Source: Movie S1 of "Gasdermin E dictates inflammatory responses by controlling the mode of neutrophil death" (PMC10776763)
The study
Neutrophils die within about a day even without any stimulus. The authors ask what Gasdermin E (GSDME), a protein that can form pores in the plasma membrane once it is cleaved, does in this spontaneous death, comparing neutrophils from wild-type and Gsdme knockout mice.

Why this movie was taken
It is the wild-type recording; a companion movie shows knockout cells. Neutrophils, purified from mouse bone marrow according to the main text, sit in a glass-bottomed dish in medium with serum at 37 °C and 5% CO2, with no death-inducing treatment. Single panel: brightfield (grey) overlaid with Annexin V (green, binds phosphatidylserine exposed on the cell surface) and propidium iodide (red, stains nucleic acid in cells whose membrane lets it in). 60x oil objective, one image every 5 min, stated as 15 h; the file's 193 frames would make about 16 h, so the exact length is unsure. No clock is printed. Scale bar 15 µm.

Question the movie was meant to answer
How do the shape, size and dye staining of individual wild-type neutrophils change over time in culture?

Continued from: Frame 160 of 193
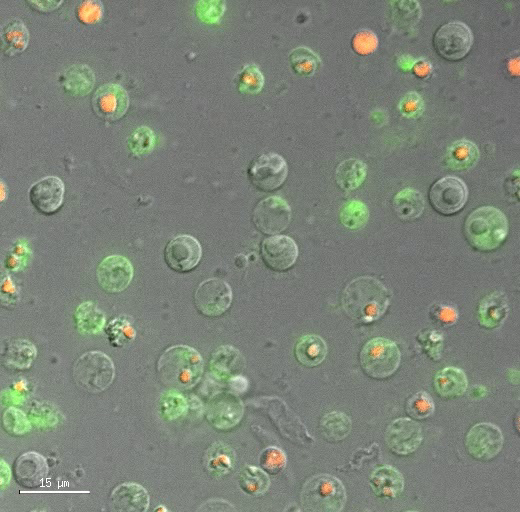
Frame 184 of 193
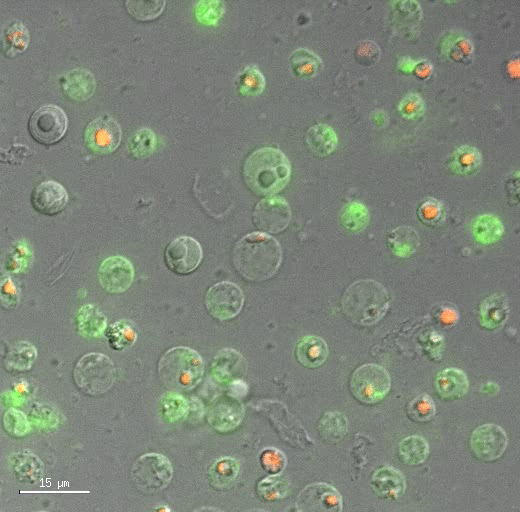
Most of the remaining intact neutrophils now fail, after sitting for long periods with compact cores. One large cell beside the Annexin V-bright corpses, with Annexin V close to background, has kept a visible core and excluded propidium iodide since about frame 115. It is still smooth at about 8.4 µm at frame 174, crumples toward 6 µm at frame 175, stains faintly at frame 176 and brightens by frame 180. Nuclear compaction can thus precede rupture by about 5 h. Another unstained cell collapses around two stained masses between frames 170 and 171, and a third core-bearing cell crumples between frames 172 and 174.

One smooth, core-bearing cell instead balloons from about 8 to 10.5 µm, mostly between frames 163 and 164, with little Annexin V. Its core ends flattened against the membrane, and propidium iodide marks only that thin crescent, from about frame 174. The 50-min delay suggests limited early leakage or poorly accessible DNA.

A vacuolated cell in the same short row of cells exposes phosphatidylserine more strongly from about frame 168 and swells to roughly 10.5 µm, still excluding propidium iodide from its rounded inclusions at frame 184, so swelling again precedes nuclear staining.

The large pale ghost loses most of its nuclear signal. Only about three neutrophils still look intact, and they bind little or no Annexin V.

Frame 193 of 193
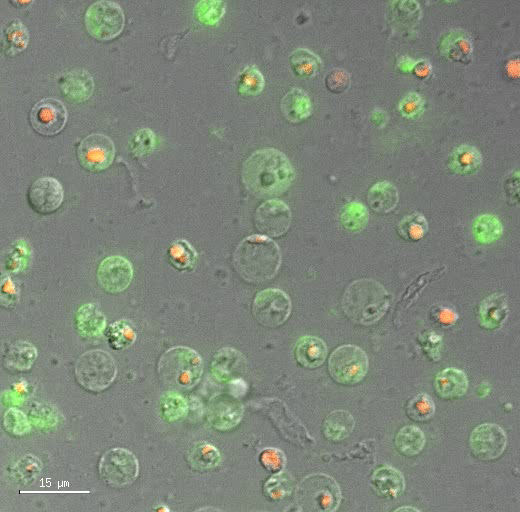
The last neutrophils with compact cores now lose their barrier. One keeps its core and excludes propidium iodide at frame 188, then is crumpled with faint nuclear staining at frame 189; it shrinks from about 8 to 6 µm as two masses brighten. It had bound weak Annexin V beforehand. The other clears at frame 188, its core darkens and shrinks, and that core stains from frame 190, yet the body stays round near 8 µm. This one shows no Annexin V above background until its nucleus is stained, so detectable phosphatidylserine exposure is not an obligatory prelude to leakage here.

The vacuolated cell swells slightly further, to about 11 µm, while its inclusions shrink and blur without propidium iodide. They may be vacuoles, or nuclear material already losing its DNA. The neighbouring 10.5 µm ghost keeps its stained crescent, so a lysed envelope can persist for hours.

Only one granular cell, weakly Annexin V-positive, still looks largely intact. Wild-type neutrophils thus die asynchronously, many becoming leaky by either shrinkage or ballooning. That fits secondary lysis through pores, but GSDME's share requires the knockout comparison.

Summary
Unstimulated neutrophils carry out their own death asynchronously, and purified culture leaves most corpses uncleared. At the start most cells were round, granular, about 8 µm across and dye-free, with a few already dying or dead. Over the first 3.5 h (to frame 43), cells exposed phosphatidylserine (Annexin V), became coarse or vacuolated, and sometimes extended tails before propidium iodide reached the nucleus. From about 5 to 9 h (frames 60–105), positive but sealed cells accumulated, and compact cores, probably condensed nuclei, became common; unstained neighbours still blebbed and migrated. From about 9 to 16 h (frames 105–193), core-bearing cells failed, many within a single interval after waiting up to about 5 h. They shrank to 5–7 µm, stayed round, or ballooned to about 10 µm. By the end, pale ghosts and stained corpses dominated, with one granular cell largely intact. Caspase-3 activation followed by GSDME pores could explain much of this, but neither was imaged. Times assume 5-min intervals.

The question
The movie answers this clearly in outline, partly for individual cells. Many neutrophils bind Annexin V first, remodel while sealed, then admit propidium iodide; a few leak with little or no Annexin V (frames 98–107, 187–190). Size has no single course. One cell swelled to 9.5 µm about 25 min before staining (frames 46–51). Others ballooned to 10–10.5 µm, largely within one interval, and stained 15–50 min later (127–132, 146–150, 163–174). Several shrank as they stained (83–95, 103–104, 174–180). Ghosts can persist for hours, some losing nuclear signal. The 5-min interval hides rapid rupture, and crowding, motility and focus limit tracking. Swelling and leakage fit lytic death through pores, but in other cell types secondary necrosis can proceed without GSDME (PMC12697764), and NINJ1 also ruptures membranes after apoptosis (PMC9754625), so assigning it to GSDME needs the knockout comparison.

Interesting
1. Sealed, Annexin V-positive cells retract tails and shed membrane (frames 57–79) without nuclear dye entry, suggesting active cortex and membrane repair after phosphatidylserine exposure. Confidence is high for reversible distortion and for one shed process, moderate for recurrence and repair. Test with a membrane dye, faster 3D imaging, and inhibitors of ROCK or ESCRT-III repair.

2. A compact core does not commit a cell to prompt rupture or to strong Annexin V binding. One cell kept a core, near-background Annexin V and an intact barrier from about frame 115 to 174, roughly 5 h, then collapsed within 5–10 min. In another, the core and weak Annexin V appeared together (frames 88–95). Nuclear condensation may therefore be separable from phosphatidylserine exposure and rupture. Confidence is high for the delay, moderate for the core being the nucleus. Test with a live DNA dye and a caspase-3 reporter, with and without caspase inhibition.

3. Some cells become pale ghosts without stained nuclei, others swell well before nuclear staining, and leaked cells lose their stain (frames 36–57, 105–115, 156–193). The propidium iodide-stained area peaked near frame 105 and had fallen by about half by the end although cells kept dying, with bleaching a possible contributor. Propidium iodide timing and counts may miss early lesions and deaths. Confidence is moderate. Test with preloaded calcein, graded-size dextrans, LDH release and a DNA label, in wild-type and Gsdme knockout cells.

